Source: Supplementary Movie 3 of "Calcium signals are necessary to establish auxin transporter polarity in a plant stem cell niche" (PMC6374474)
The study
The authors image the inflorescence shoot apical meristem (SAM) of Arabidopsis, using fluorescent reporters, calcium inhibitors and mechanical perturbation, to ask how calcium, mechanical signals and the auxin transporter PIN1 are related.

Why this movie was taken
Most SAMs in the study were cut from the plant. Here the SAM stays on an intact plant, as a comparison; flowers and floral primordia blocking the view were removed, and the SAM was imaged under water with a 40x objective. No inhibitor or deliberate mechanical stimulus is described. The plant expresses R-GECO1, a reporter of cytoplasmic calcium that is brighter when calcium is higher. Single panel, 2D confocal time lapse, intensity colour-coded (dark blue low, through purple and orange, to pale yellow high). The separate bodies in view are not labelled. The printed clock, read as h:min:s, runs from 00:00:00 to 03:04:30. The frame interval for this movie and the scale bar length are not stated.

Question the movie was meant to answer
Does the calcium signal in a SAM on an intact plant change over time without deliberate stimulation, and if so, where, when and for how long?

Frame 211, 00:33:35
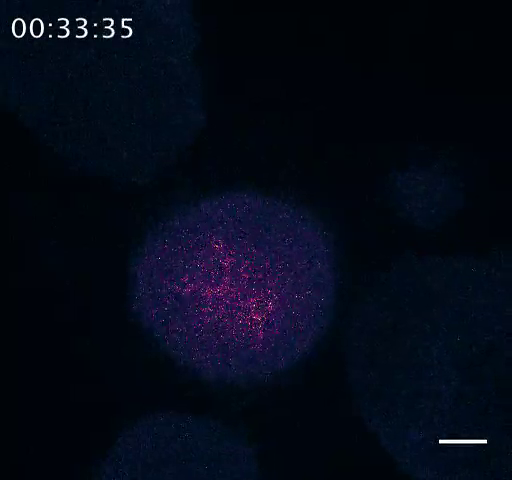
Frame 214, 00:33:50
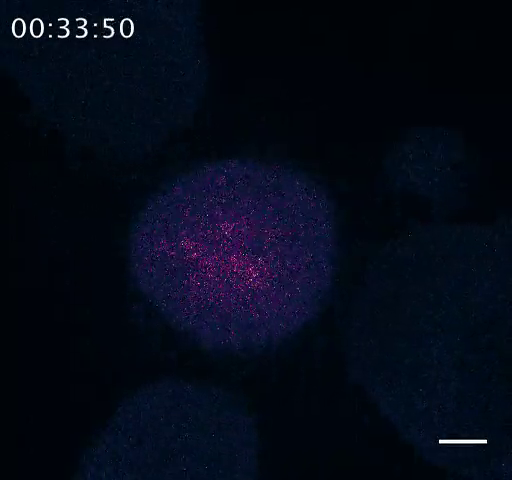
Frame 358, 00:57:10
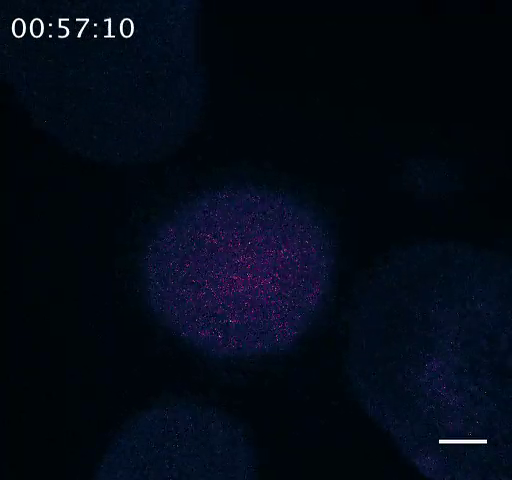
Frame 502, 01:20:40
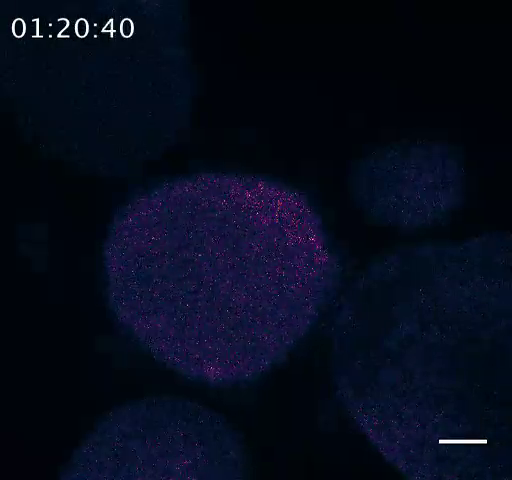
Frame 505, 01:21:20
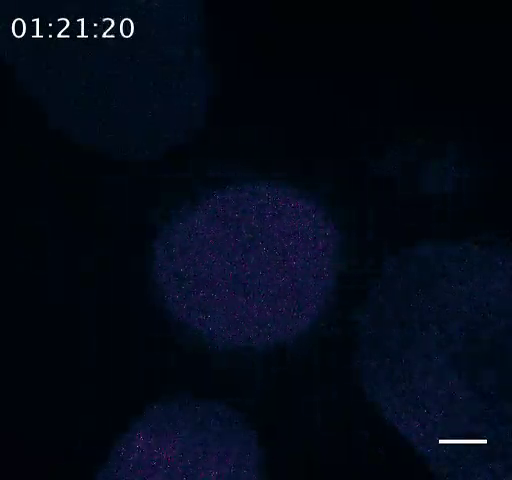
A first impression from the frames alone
Successive group rises in one meristem take different routes at very different apparent speeds. Seen and recorded in the notes: the 0:45 rise crosses the whole dome from the large-bud side in little more than a minute and leaves it almost evenly bright (0:46:50). The 0:57 rise goes from centre to rim in about 2.5 min, and the 1:09 rise takes about 5 min, with the centre already dim while the rim is bright (1:18:50). Full width in about a minute against half width in 5 min is very roughly an eightfold difference in apparent in-plane speed. Inference: one medium with fixed relay properties should not vary this much. Excitability may change with time since the last rise, the fast event may be near-synchronous triggering from below rather than lateral relay, or the plane may cut a three-dimensional wave at different angles.

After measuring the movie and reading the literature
Meristem calcium surges spread at different apparent speeds
In one living shoot tip, three successive spontaneous calcium surges took about one, under two, and four to five minutes to spread through the imaged slice, but the slice lay at a different depth each time, so a true change in wave speed is untested.

The test that would decide this finding, fast volume imaging, cannot be run: oscillations were recorded as single planes. What follows concerns apparent speed in a slice.

Spontaneous calcium rises sweep this meristem roughly every quarter hour. I registered the dome and timed when each small area reached half its own peak. Three of six rises could be timed above noise. Activation was spread over 67 s in the 0:46 rise, 102 s in the 1:00 rise and 299 s in the 1:16 rise, against 15-52 s expected if every area rose together. In an identical central disc the values were about 67, 100 and 223-243 s, whatever the channel or smoothing. That is about fourfold, not eightfold. Routes differ too. The first starts broadly in the centre, moves right, then through lower left to upper left. The second spreads outward lopsidedly. The third is a clean expanding ring with a dim centre.

Variable spread recurs in both other movies measured: 45-150 s over six rises and 32-169 s over ten.

Whether true speed varies is unknown. Before the three rises the dome section measured 157, 174 and 185 px, and a neighbouring primordium grew from 6 to 20 to 45% of dome brightness, so the fastest rise was in the shallowest section and the slowest in the deepest. A flat section can make a front look faster than it is, never slower. A constant-speed wave starting about 100 px below would reproduce the fast rise's spread. In Movie 1 spread follows section size (rho 0.94, n=6), but almost as closely follows elapsed order (0.89).

Several results oppose pure geometry. Movie 2 shows no relation to size (rho 0.09, n=10). The constant-speed model gives at most 182 s for the slow rise, which took longer. Each area also stayed bright longer in that rise, 290 s against 186-196 s; cutting angle cannot do that, though depth or the sinking plane might, since in Movie 1 duration also follows section size. A weak later rise at similar section size looked nearly synchronous.

Time since the last rise is unlikely to set speed: the intervals were about 14, 14 and 15.5 min.

The paper already reports varied origins and slow spread compared with mechanical waves. What remains is the rise-by-rise difference within a meristem, and the warning that one drifting plane cannot measure wave speed.

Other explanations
1. True change in speed or excitability between rises (about 30%). For: local FWHM lengthens with slow spread in the main movie (D against B and C; B and C do not differ in the same direction: 196 vs 186 s) and in Movie 1 (rho 0.90, n=5, p=0.04), not significantly in Movie 2 (0.50, n=10, p=0.14). Against: in Movie 1 local FWHM also follows section size (rho 0.89, n=5), so depth could explain both. Spread does not track amplitude in Movie 1 (-0.49, p=0.33) or Movie 2 (-0.27, p=0.45).
2. Recovery time since the last rise sets speed (about 5%). Against: peaks at about 32, 46, 60, 75.5 min give intervals of about 14, 14, 15.5 min, and the slowest rise follows the longest. Movie 1's last five measured rises are 23.7-25.4 min apart with spreads 45-150 s. Only three intervals in the main movie, so a small effect is not excluded.
3. Near-synchronous arrival from below in B: a special case of the best account. For: rings 0-48 px within 12 s. Untested in one plane.
4. Deeper tissue conducts more slowly than the epidermis (about 10%). Fits B-C-D and Movie 1; Movie 2 does not fit.
5. Noise, display or focus jump making the spread (<3%). Against: spreads are 2.5-7 times the nulls (2.5 for B) and no refocus jump falls inside the rising phases of B-D.

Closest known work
Nearest: PMC6374474 (opened), the source. Same oscillations, varied origins, slow spread with wide variation between samples. Left as new: the rise-by-rise spread within one meristem (3 rises here, 6 and 10 in Movies 1 and 2) and its confound with section depth.
PMC5317010 (opened): Drosophila discs. Same: repeated spontaneous tissue waves of variable origin; speed differs by layer (15-18 um/s pouch, 36 um/s or faster peripodial membrane) and scales with cell size. Differs: animal, far faster, gap junctions, speed treated as a stable property.
PMC8601605 (opened): wing-disc model and experiments with spikes, transients, waves and global fluttering set by stimulation. Differs: no successive-wave speeds in the passages read.
PMC4980486 (listing only): slow mechanically induced waves in wing disc.
Nothing closer in checks, which match only titles and abstracts of open papers.

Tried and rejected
Eightfold range: rejected, 3.5-4.5-fold. B as a simple crossing from the large-bud side: too simple. Recovery interval as main cause: not supported. Depth alone as cause: not supported in Movie 2. Amplitude as cause: no relation. Noise as cause: null. Rises A, E, F: dropped for speed, near noise. First masks merged neighbouring bodies and were replaced; the first size measure in Movie 2 and one fit failed and were rerun. Automated clock reading was unreliable (38 non-increasing steps), so clocks for frames 261-509 were read by eye from the montage.

